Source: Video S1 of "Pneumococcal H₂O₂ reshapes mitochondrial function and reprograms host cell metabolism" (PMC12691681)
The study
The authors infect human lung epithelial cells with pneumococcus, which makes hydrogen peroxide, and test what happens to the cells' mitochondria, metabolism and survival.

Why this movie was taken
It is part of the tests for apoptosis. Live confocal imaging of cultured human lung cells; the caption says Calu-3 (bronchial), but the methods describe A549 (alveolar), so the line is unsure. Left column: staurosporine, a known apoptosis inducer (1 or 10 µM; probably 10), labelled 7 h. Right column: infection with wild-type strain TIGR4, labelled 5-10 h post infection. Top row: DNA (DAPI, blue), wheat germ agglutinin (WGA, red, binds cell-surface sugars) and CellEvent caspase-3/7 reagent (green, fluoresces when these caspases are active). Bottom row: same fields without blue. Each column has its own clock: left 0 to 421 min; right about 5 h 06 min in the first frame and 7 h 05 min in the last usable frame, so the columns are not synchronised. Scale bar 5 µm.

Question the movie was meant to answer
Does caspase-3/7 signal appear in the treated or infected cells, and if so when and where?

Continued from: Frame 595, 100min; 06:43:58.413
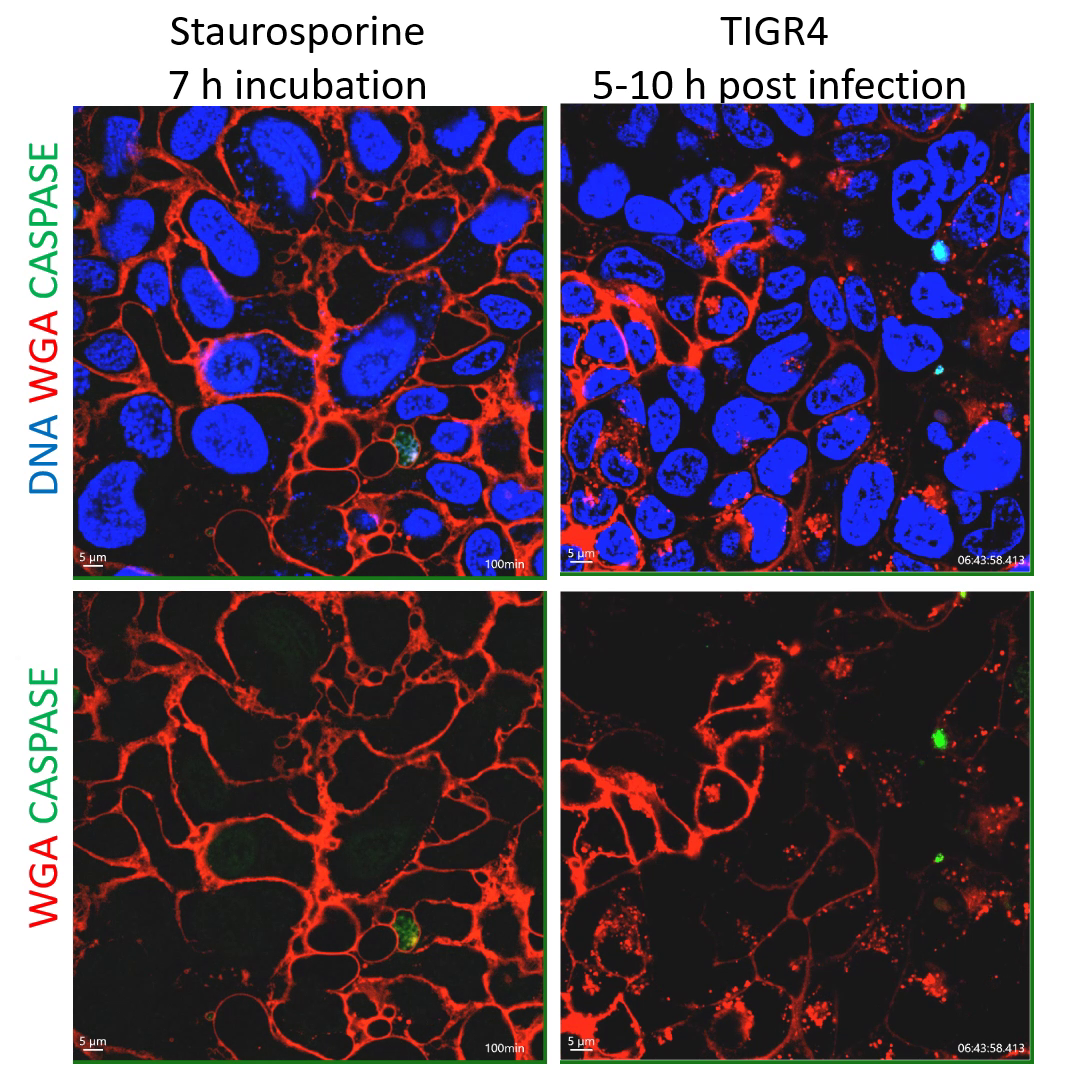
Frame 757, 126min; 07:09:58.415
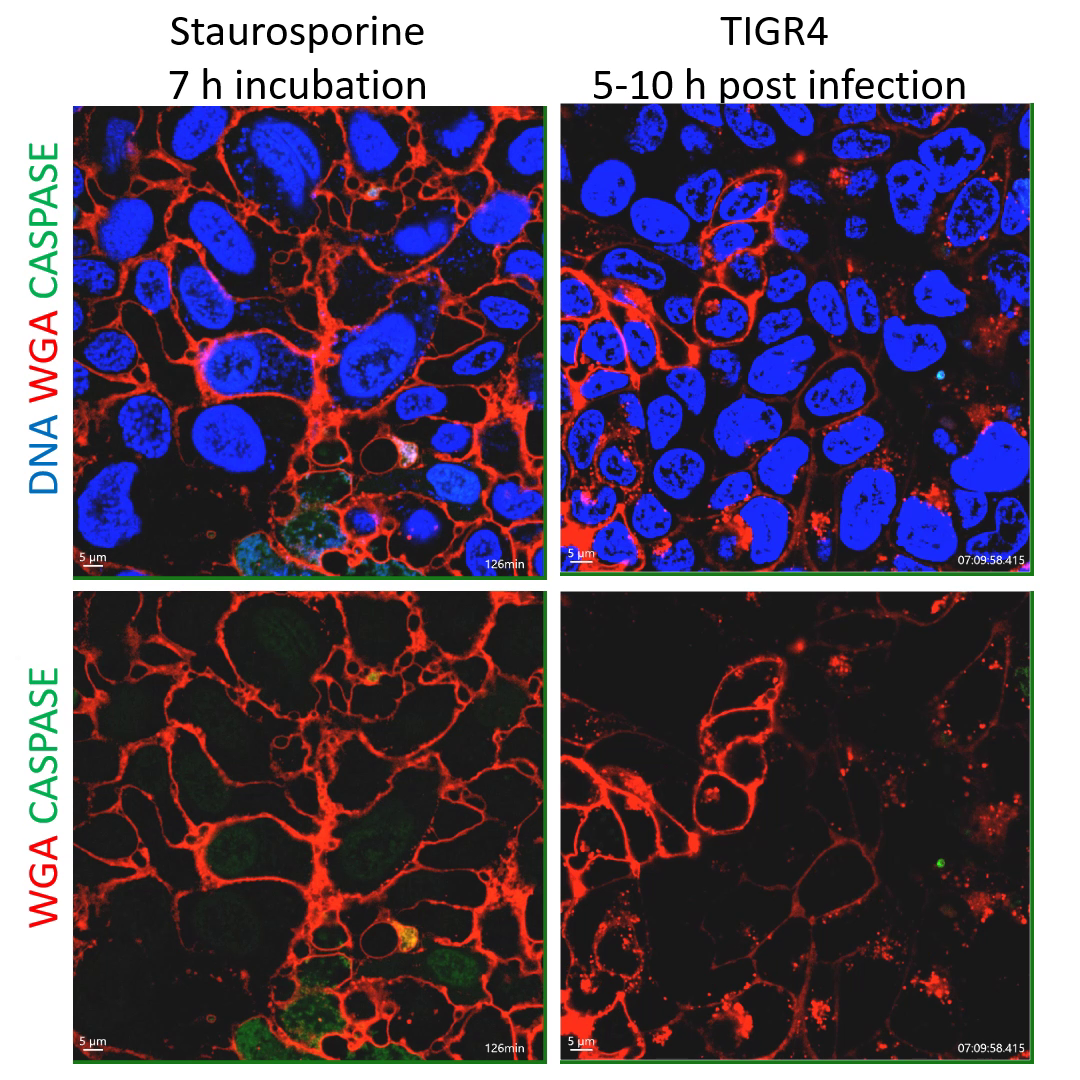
Executioner caspase signal now spreads among the staurosporine-treated lower cells. At about 113 minutes, cytoplasm that already held DNA-stained specks becomes positive for caspase-3/7 and granular within a minute or two. A large bleb beside it shrinks, fills with DNA stain and then with caspase signal by about 122 minutes, and a small bubble among the upper cells does the same at about 123. Blebs are thus loading with signal in place rather than only vanishing, as the first one did. A nearby oval nucleus gains signal gradually while keeping its outline, the most convincing nuclear activation so far and a sign that caspases can act before visible fragmentation. The first positive bleb shrinks and takes on strong WGA signal, which supports a leaky membrane that exposes internal glycoproteins. The upper nucleus that had dimmed returns intact, supporting a focus change.

In the infected sheet, the larger caspase-positive DNA body fades and disappears around 07:00, together with its DNA, so it probably detached or left focus rather than switching off. The smaller spot persists, and nearby intact nuclei remain negative.

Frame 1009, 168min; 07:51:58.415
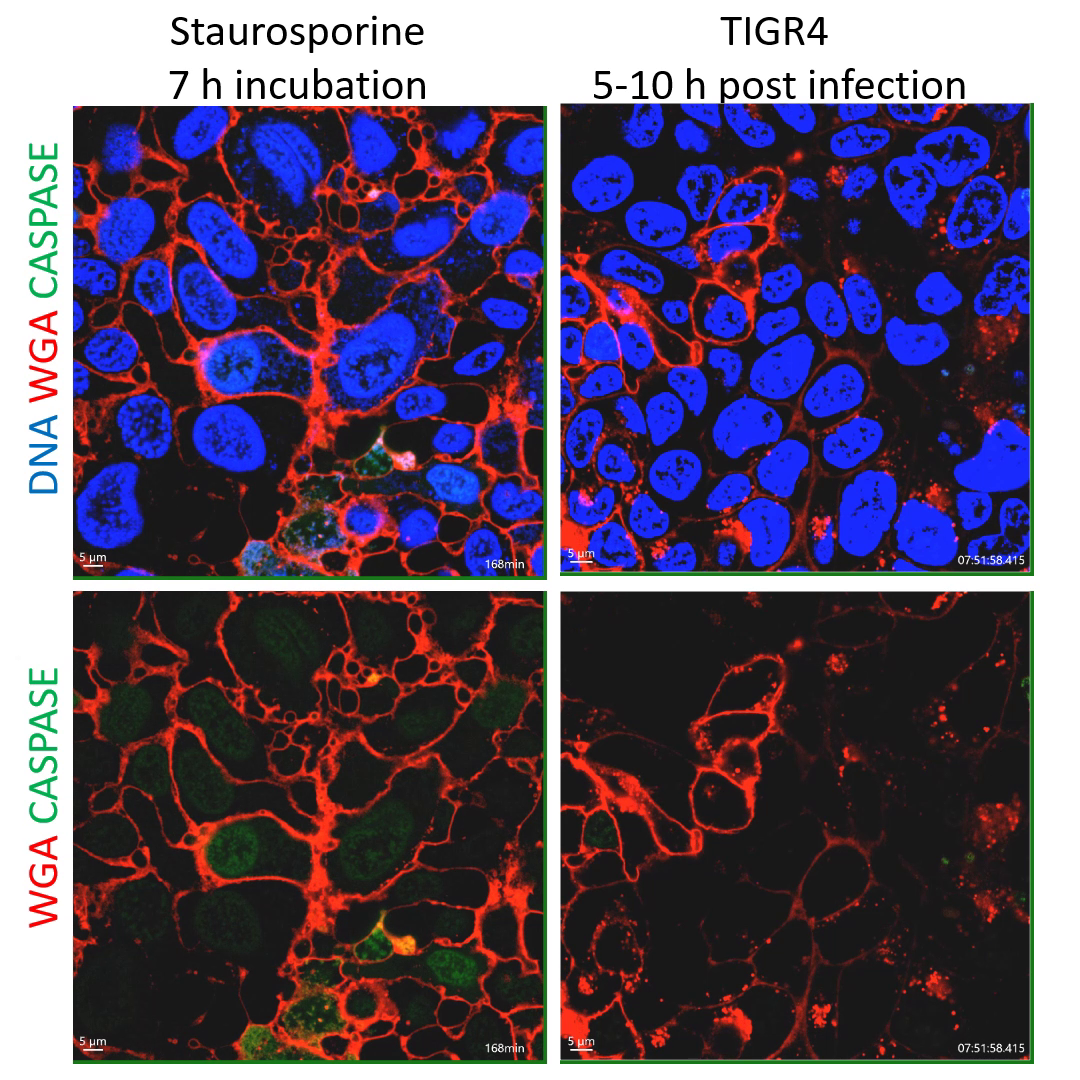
Under staurosporine, executioner caspase activity now reaches nuclei that are still whole. The nucleus left of centre brightens gradually in caspase-3/7 signal while keeping its oval outline, and weaker signal rises in the large nucleus to its right and several upper ones. This supports the early haze as real activation, although slow dye uptake could contribute. At about 164-165 minutes the bleb beside the first compacted one floods evenly with caspase signal in under two minutes, then breaks into DNA-stained granules and shrinks. The even filling, before any DNA granules show, suggests the reporter's cut dye enters with fluid or cytosol and afterwards settles on nucleic acid. Lower positive cells shrink, leaving thin WGA-lined strands like retraction fibres, while bubbles multiply among the upper cells.

In the infected sheet, one intact nucleus in the strongly outlined group gains diffuse caspase signal by 07:51, so activation is no longer confined to small bodies. It remains rare: most nuclei stay negative. At the damaged side, a faint second positive body appears around 07:37 and the older spot later dims, perhaps through drift or breakdown. The chain's lowest cell loses most of its internal WGA patch.

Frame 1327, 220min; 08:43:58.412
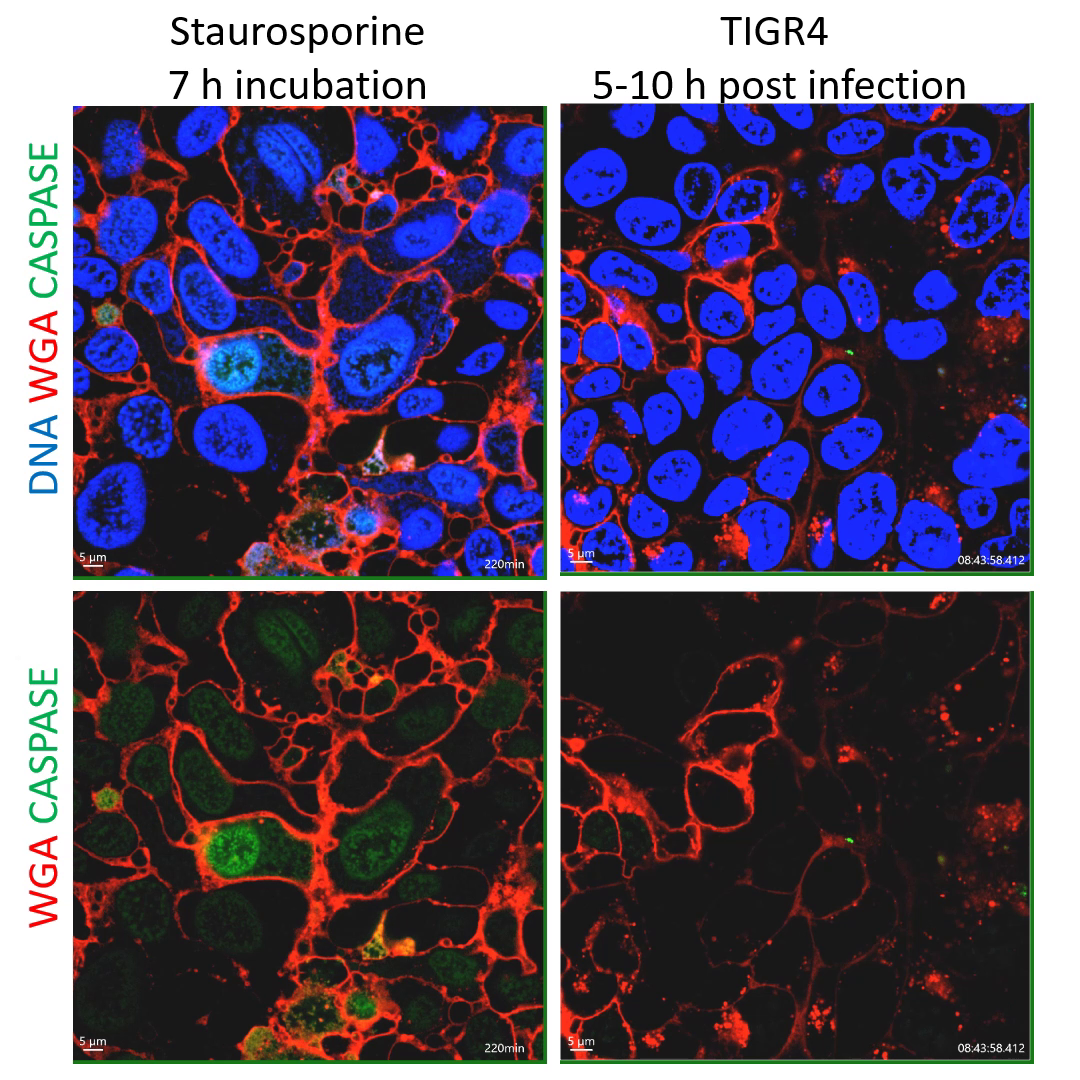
Under staurosporine, the cell left of centre commits to executioner caspase activity. Its nuclear caspase-3/7 signal climbs slowly, doubles between about 178 and 184 minutes and keeps rising, while its speckled cytoplasm also gains signal. WGA stays outside this cell, so its membrane still holds and reporter flooding in cannot easily explain the rise. The nucleus keeps its oval outline, so caspase activity precedes fragmentation. The large nucleus to its right and several others rise more weakly, and a small nucleus beside the lower granular cell switches on at about 173-176 minutes. The lower oval nucleus that was positive earlier loses about half its signal without losing DNA stain or moving, so bound dye can fade. At about 201 minutes a bubble at the far left edge fills with signal inside its own outline, as earlier blebs did.

In the infected sheet, the intact nucleus noted earlier stays only faintly positive. Another, beside the outlined chain, clears DNA from its centre into a thick rim without caspase signal, so chromatin can rearrange before caspases act. A tiny, bright caspase spot appears by 08:43 between cells, more likely debris than a dying nucleus. Some strongly WGA-outlined borders blur or draw together.

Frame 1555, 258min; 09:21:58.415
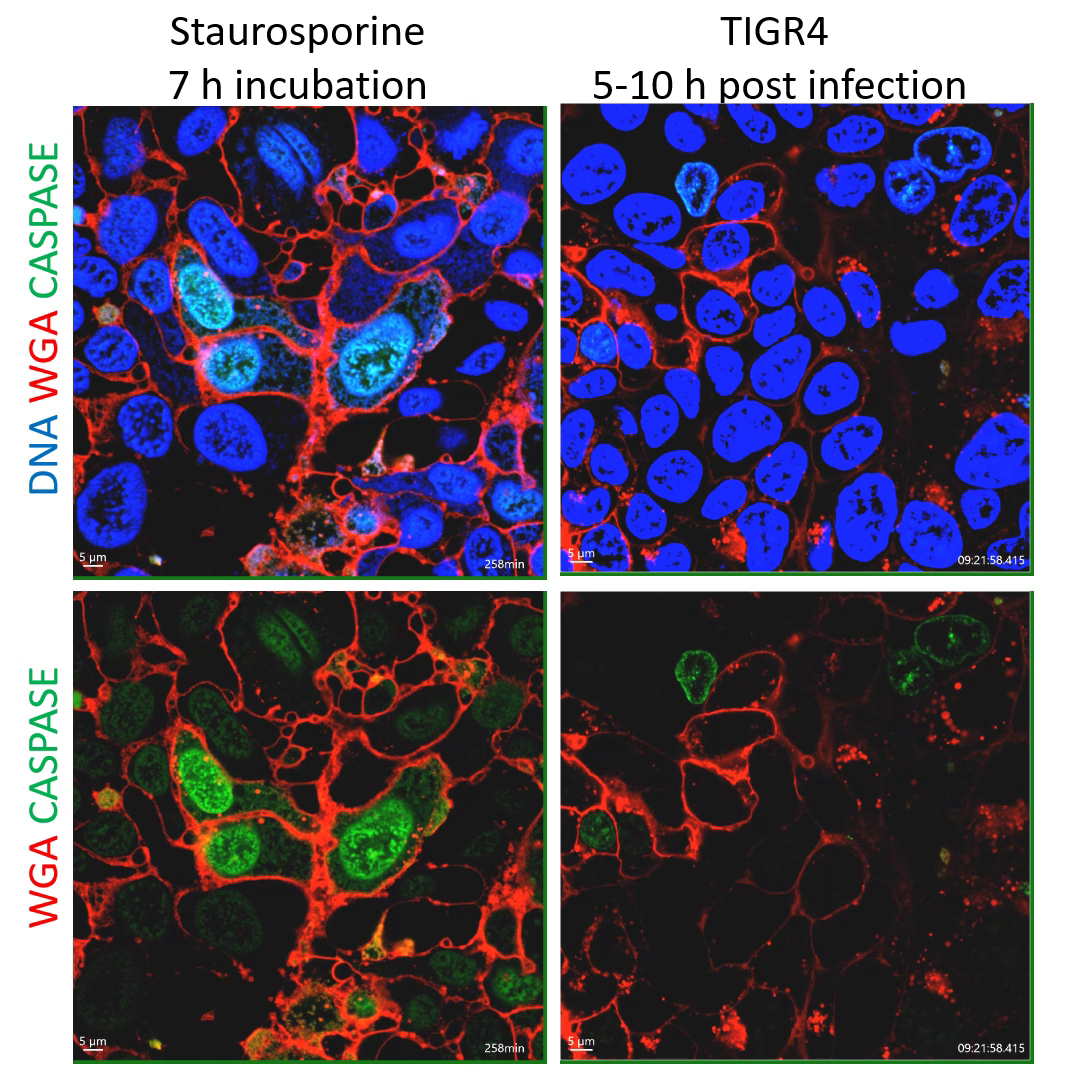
Under staurosporine, neighbouring cells flip to strong caspase-3/7 signal one at a time. The nucleus just above the already positive cell left of centre jumps from faint to strong between about 232 and 237 min, and the large nucleus to its right from about 254 min. A nucleus at the lower right starts to jump at 256-258 min, and a speckled cell among the upper ones turns granular and positive at 226-229 min. In the first two, the cytoplasm gains DNA stain in the same minutes, and WGA seeps into it soon after one jump and during the other. Their membranes are therefore becoming leaky. Mitochondrial permeabilisation may have set caspases going earlier, during the faint phase, while the sharp rise may partly be reporter flooding in. Caspase-3 can itself open the membrane by cleaving gasdermin E (PMC5216131), but nothing here reports it. Nuclei keep their outlines.

Infected cells now activate in whole nuclei too. The one beside the outlined chain that had already cleared its centre gains signal from about 08:50, and two adjoining nuclei toward the damaged side follow around 09:02; the earlier faint nucleus also strengthens. The three newly positive nuclei carry signal mainly at the rim and in internal clumps, following where their DNA lies. Most nuclei remain negative.

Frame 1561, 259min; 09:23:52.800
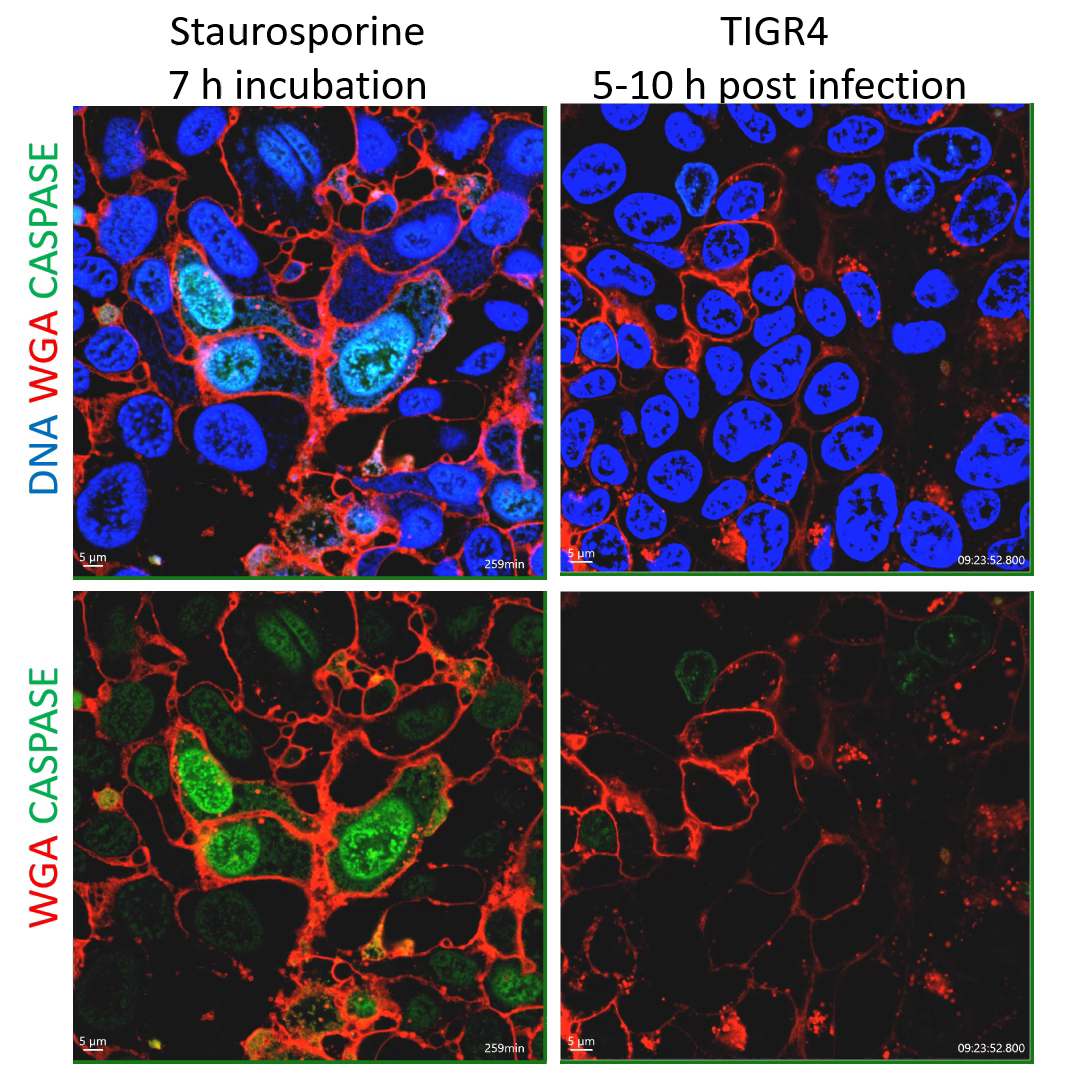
The staurosporine-treated cells are caught mid-event in this one- to two-minute interval. The nucleus at the lower right keeps brightening after its jump began a minute or two earlier, and the large nucleus right of centre is still gaining caspase-3/7 signal, so each switch takes several minutes to complete. The two other strongly positive nuclei stay whole and change little, and their speckled cytoplasm keeps its weaker signal.

In the infected sheet, every caspase-positive nucleus dims at once, including the one beside the strongly outlined group, the adjoining pair toward the damaged side and the fainter nucleus noted earlier. Caspases are probably not switching off, because unrelated cells would not lose signal in the same minute. DNA staining also looks less saturated and the clock breaks its regular rhythm, so an imaging restart or setting change is likelier.

The positive nuclei keep their outlines and rim-and-clump pattern, and their DNA stain follows the same pattern. That fits chromatin gathering at the envelope, but negative nuclei also have dark gaps, probably partly nucleoli.

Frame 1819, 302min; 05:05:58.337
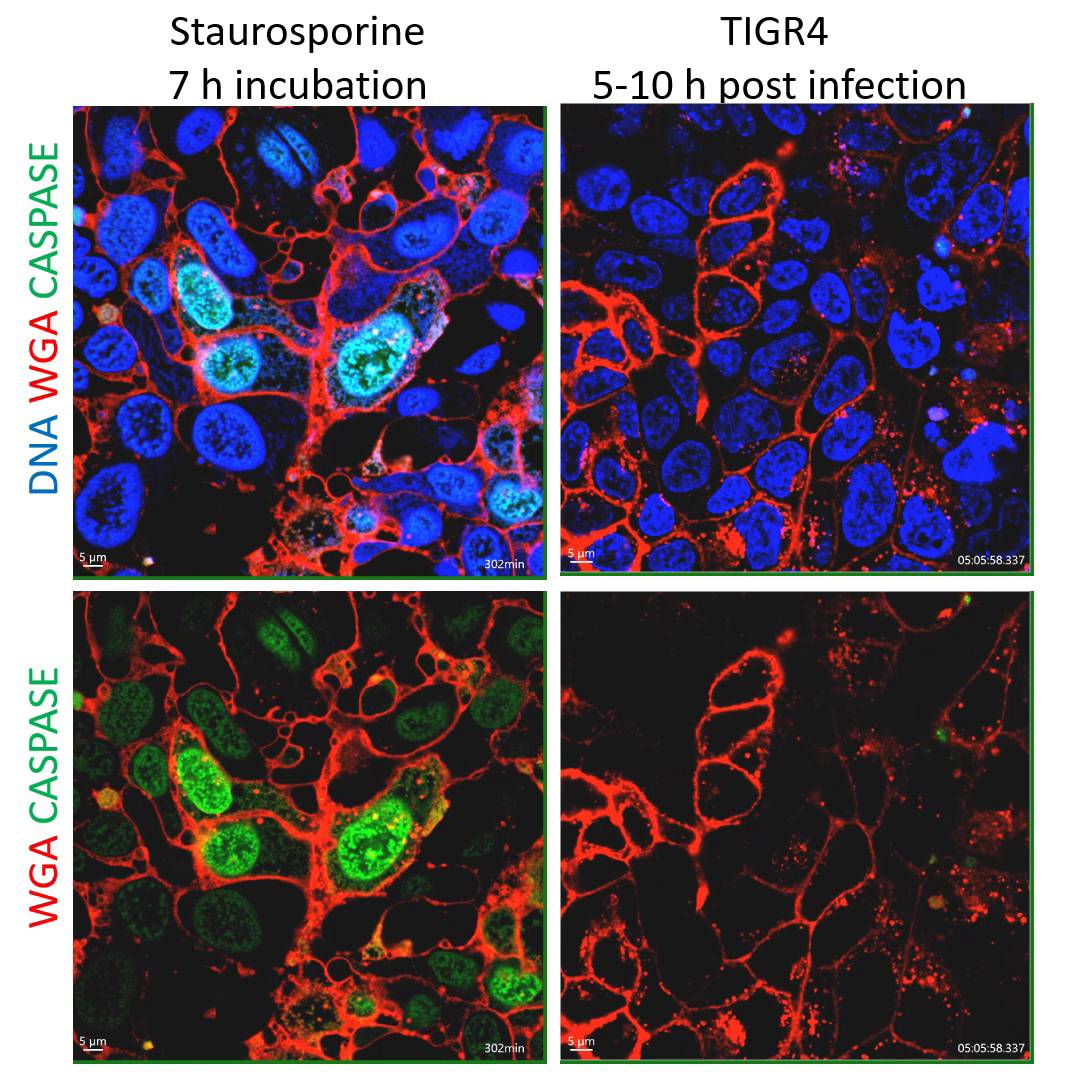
Infected cells reach their clearest executioner caspase activity late in the recording, up to 10:05, then the infection movie loops back to 05:05, so the negative nuclei now on display are the starting state, not recovery. Before the loop, a large nucleus on the damaged side switches from negative to strongly caspase-3/7-positive from about 09:32 and keeps brightening. A smaller one nearby follows at 09:42-09:46; already round, it shrinks by about a quarter in area as it turns positive, which fits pyknosis, and its signal then fades a little. The nucleus in the strongly WGA-outlined group rises gradually to become the third strong one, while the rim-positive nuclei stay dim and two of them fade. Hydrogen peroxide or pneumolysin injury to mitochondria could feed this activation, but no marker here tests that. About three of some 47 nuclei are strongly positive at the end, so it stays a minority response.

Under staurosporine, the lower-right nucleus completes its switch by about 268 min and then rises slowly. WGA keeps entering the cytoplasm of the large positive cell and of the one above the cell left of centre, which itself still excludes it. Faint nuclei, including the cleft one near the top, rise slightly. Positive nuclei stay whole.

